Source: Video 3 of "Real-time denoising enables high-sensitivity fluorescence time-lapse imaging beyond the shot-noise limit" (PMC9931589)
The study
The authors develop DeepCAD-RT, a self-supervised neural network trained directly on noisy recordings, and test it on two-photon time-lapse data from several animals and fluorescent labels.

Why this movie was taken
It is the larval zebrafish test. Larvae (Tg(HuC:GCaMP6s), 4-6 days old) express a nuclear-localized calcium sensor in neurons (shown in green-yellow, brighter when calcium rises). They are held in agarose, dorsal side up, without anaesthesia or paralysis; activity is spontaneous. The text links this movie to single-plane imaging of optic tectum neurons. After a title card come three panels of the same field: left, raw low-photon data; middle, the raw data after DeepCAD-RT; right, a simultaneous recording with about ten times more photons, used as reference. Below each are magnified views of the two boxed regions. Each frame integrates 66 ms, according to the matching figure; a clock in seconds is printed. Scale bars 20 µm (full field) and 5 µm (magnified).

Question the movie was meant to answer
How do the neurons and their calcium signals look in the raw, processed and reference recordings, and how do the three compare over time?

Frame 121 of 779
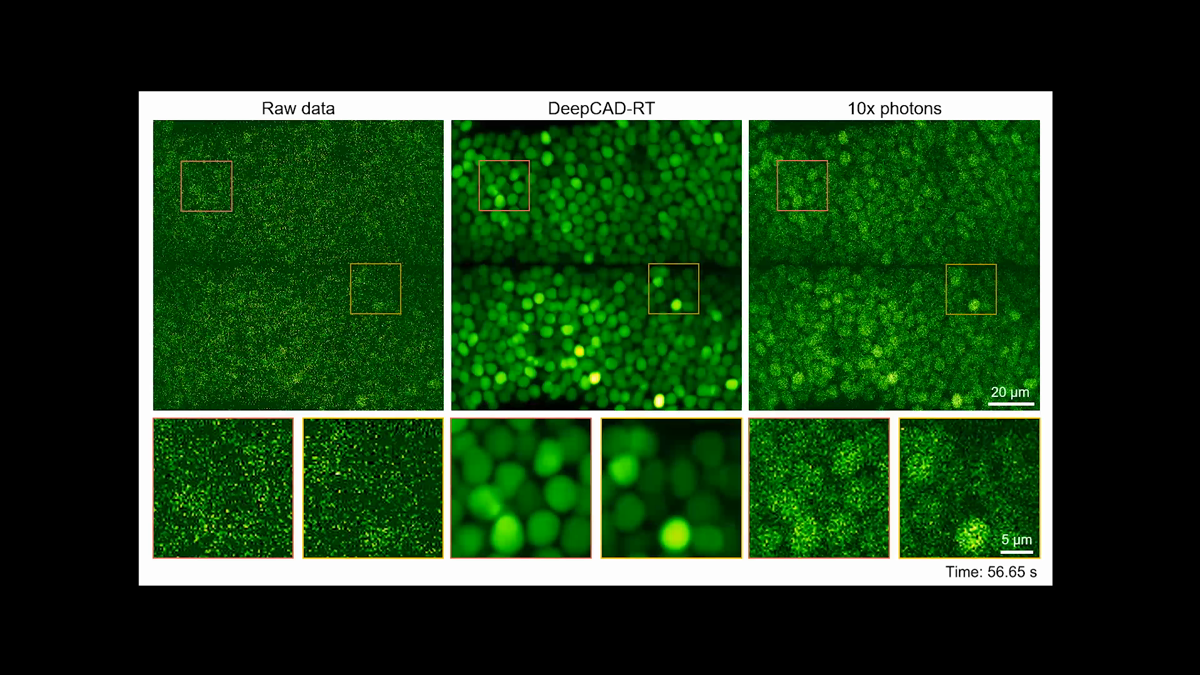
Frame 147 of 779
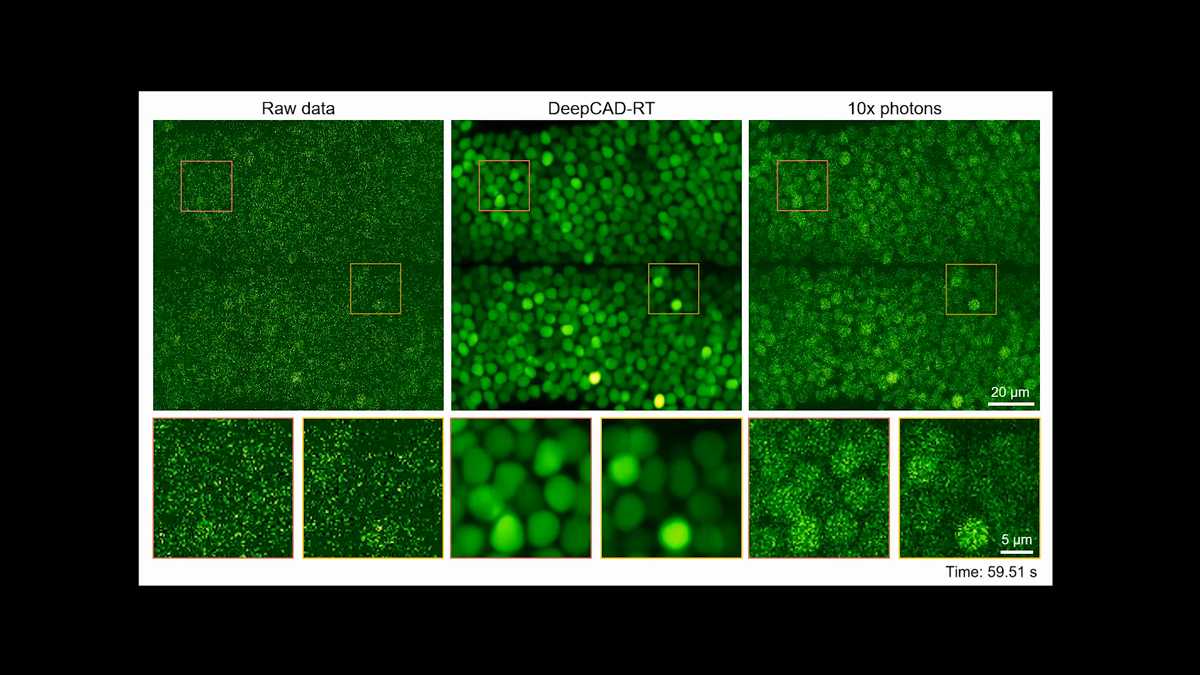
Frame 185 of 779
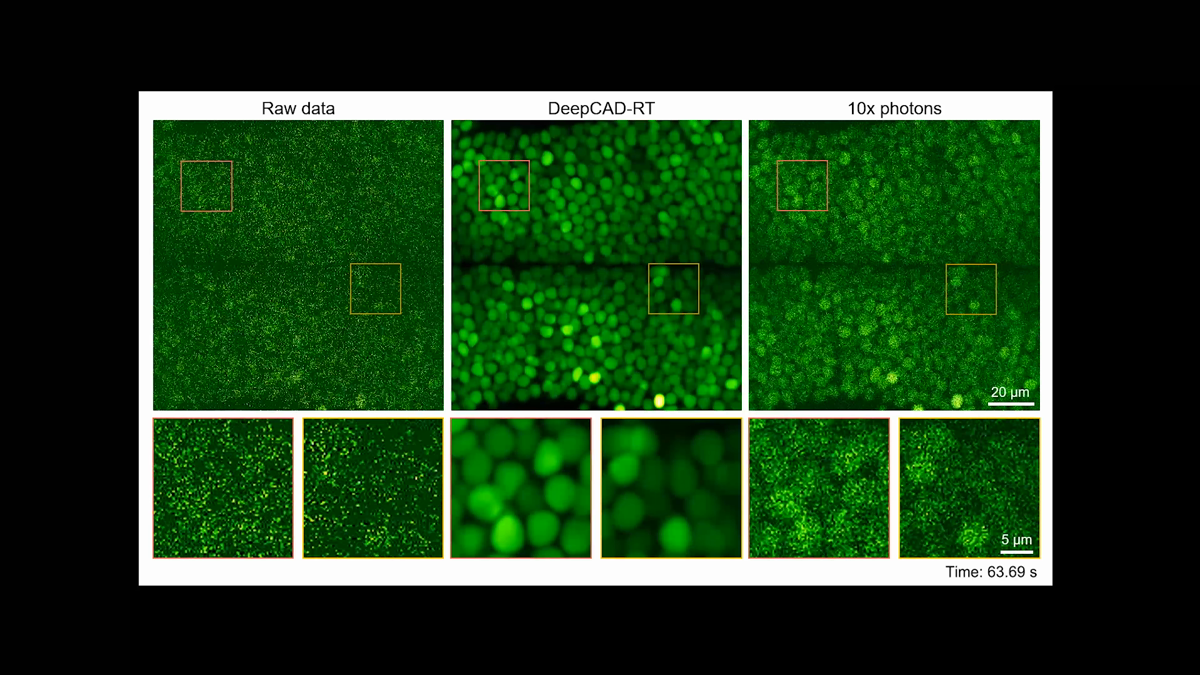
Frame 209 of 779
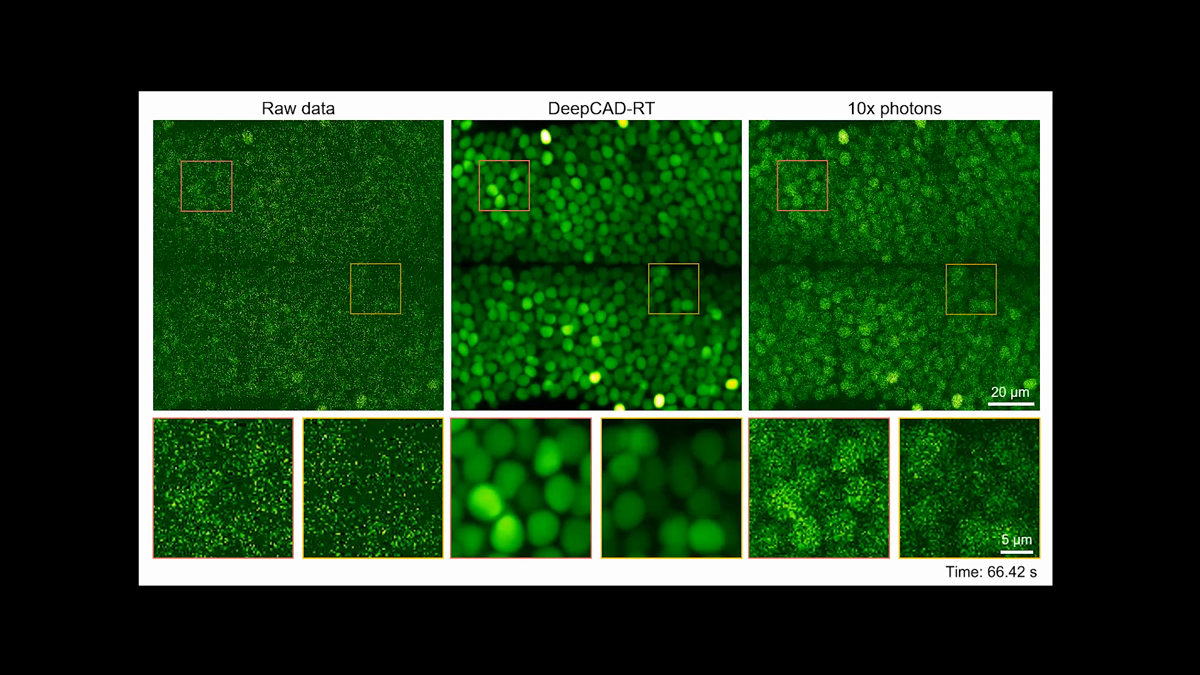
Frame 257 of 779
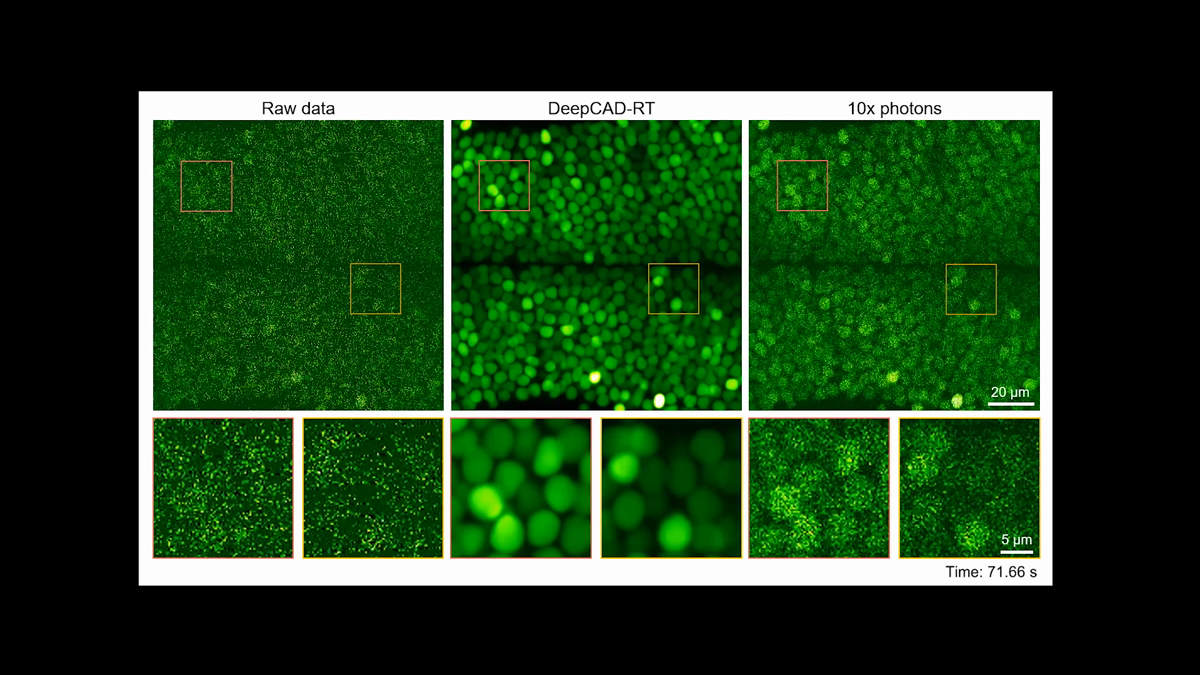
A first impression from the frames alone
The processed panel removes the twitch and appears to let a later change leak backward in time. Seen: the raw and reference fields lose nuclear shapes for one exposure at 63.89 s, but the processed panel shows no jerk. A persistently bright lower-edge nucleus already looks dimmer in the processed view by 63.69 s, before the reference falls. Known: the method learns from neighbouring frames, so it can mix future and past. Inference: event onsets and cell-to-cell order could be blurred by a few frames in either direction, and motion that would warn a user to distrust a brightness change is hidden. This bears directly on the movie's question and is not visible from still comparisons.

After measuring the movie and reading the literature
Denoiser hides a twitch and anticipates some dimming
In one zebrafish brain movie, the cleaned-up video almost entirely hides a brief twitch that is plain in both recordings, and in 4 of 9 cells that changed across the twitch it shows the change before the better recording does, probably because the software mixes each frame with future as well as past frames.

What could not be done first: the network was not available to run on synthetic steps or displaced frames, so the mechanism is inferred from one twitch in one movie.

At 63.89 s the unparalysed larva jerks for one decoded exposure. Nuclear shapes are lost in both recordings: this is the worst of 327 frames in raw and in the reference. In the processed panel the same frame ranks only 15th and still matches its neighbours at 0.987. The jerk is almost entirely hidden, though not perfectly.

The bright lower nucleus behaves as described. In the reference it stays near 130 and is 122 at 63.69 s, falls to 62 in the displaced frame, then settles near 98. The processed fall is 45% done at 63.43 s and 88% at 63.69 s. It is not the only one. Nine nuclei step across the twitch in all three panels; 4 of 9 are at least half changed in the processed panel while the reference has barely changed, against 60 of 1358 cell-steps at other times. In two of those four, however, the raw input had already drifted, so noise is enough; three of the nine show no early change.

Across the clip there is no general backward shift. Of 63 step events, 11 lead, 9 lag and 43 differ by less than one kept step, and correlation peaks at zero lag. What is general is spread: processed brightness takes about 39% from its own kept frame and 22-23% from each neighbour 0.22 s away, past and future alike; raw as a control is far sharper. Two of three other movies agree.

Misalignment is excluded by those counts. Compression is visible every 30 frames, but a pasted instantaneous step stayed instantaneous in 6 of 6 encodings. A causal filter predicts none of the fall by 63.69 s, and a centred one about 60% when the displaced frame is included; the centred filter still misses the early part, 7-14% predicted against 45% seen. The network, a symmetric 3D U-Net over 150 frames, permits such look-ahead.

The paper states that neighbouring frames must carry the same signal, and its simulations had brain motion off. Fig. 2d has an undiscussed tail of poorly matching frames. SUPPORT and FAST already state that such methods draw on future frames, FAST as a 'phantasm of temporal causality'. This is a measured instance of a known limitation. Cell-to-cell order was not tested. The practical point is to check movement, and time events against it, in the raw recording.

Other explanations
1. Panels misaligned in time (about 3%). Would shift every event. Against: zero median over 63 events, zero cross-correlation peak.

2. Video compression as main cause (about 5%). For: keyframe pulses every 30 frames, also in static labels, and one is at 181 where A's fall begins. Against: an instant step pasted into A stayed instant at kept-frame resolution in 6 of 6 H.264 encodings. Original encoder unknown.

3. Noise in the low-photon input (about 20% for A; more for others). For: raw had already moved in 2 of the 4 leading nuclei. Against for A: raw and reference at 183-185 show none of the fall (-0.29, -0.05).

4. Real early dimming masked by noise in the reference (about 10%). Single-cell noise is about 9 units; a 45% fall by 183 would be about 14 units, and the two recordings agree on none.

5. Display saturation: the map compresses high values, which would delay the visible fall, not advance it.

6. Calcium change versus lasting tissue shift: not separated; the timing argument holds for either.

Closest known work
PMC12552699 (FAST, 2025), opened, a check: nearest. Relying on temporal redundancy 'would cause a phantasm of temporal causality, wherein signal restoration highly depends on future signals, especially in 3D convolutional networks'; its own performance falls with vigorous motion. Same: the principle, 3D networks. Different: no measurement on this recording, no hidden twitch.

PMC10555843 (SUPPORT, 2023), opened, a check: says DeepCAD-RT predicts the current frame from past and future frames and is biased when dynamics are fast; tests voltage spikes and, for SUPPORT, motion. Different: no calcium onset timing against a simultaneous reference.

PMC10766531 (SRDTrans, 2023), opened, a check: dissimilar adjacent frames distort structures and kinetics in adjacency-based methods, including DeepCAD. Different: slow sampling, no twitch.

PMC11519979 (DeepVID v2), abstract only, checks.

PMC9931589 (source), opened: states the assumption, not this consequence.

Left as new: one measured instance, with the kernel width and the clustering of leads at a displaced frame.

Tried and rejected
Not possible: running the network on synthetic steps or displaced frames (no torch).

Came out against a stronger claim: no net lead in 63 events (11 lead, 9 lag); 3 of 9 stepping nuclei show no early change in processed; raw had already moved in 2 of 4 leading nuclei; the centred kernel predicts 7-14% at 183 where processed shows 45%; processed is not wholly undisturbed at 187 (rank 15 of 327); brief disturbances are visible in processed in the spine and fly movies.

Population leak of the twitch pattern: r about 0.5 at 185-195, but slopes 0.19-0.28 lie within or at the edge of the null (5-95%: -0.05 to 0.27); not claimed. A was chosen by eye; 6 of 305 cells exceed |z|=3 at 183 and at 185. Disturbed order between cells: not tested. Drosophila kernel: ill-conditioned. First scan of movie 4 included title frames and was redone. A check failed (syntax) and was rerun as 41.

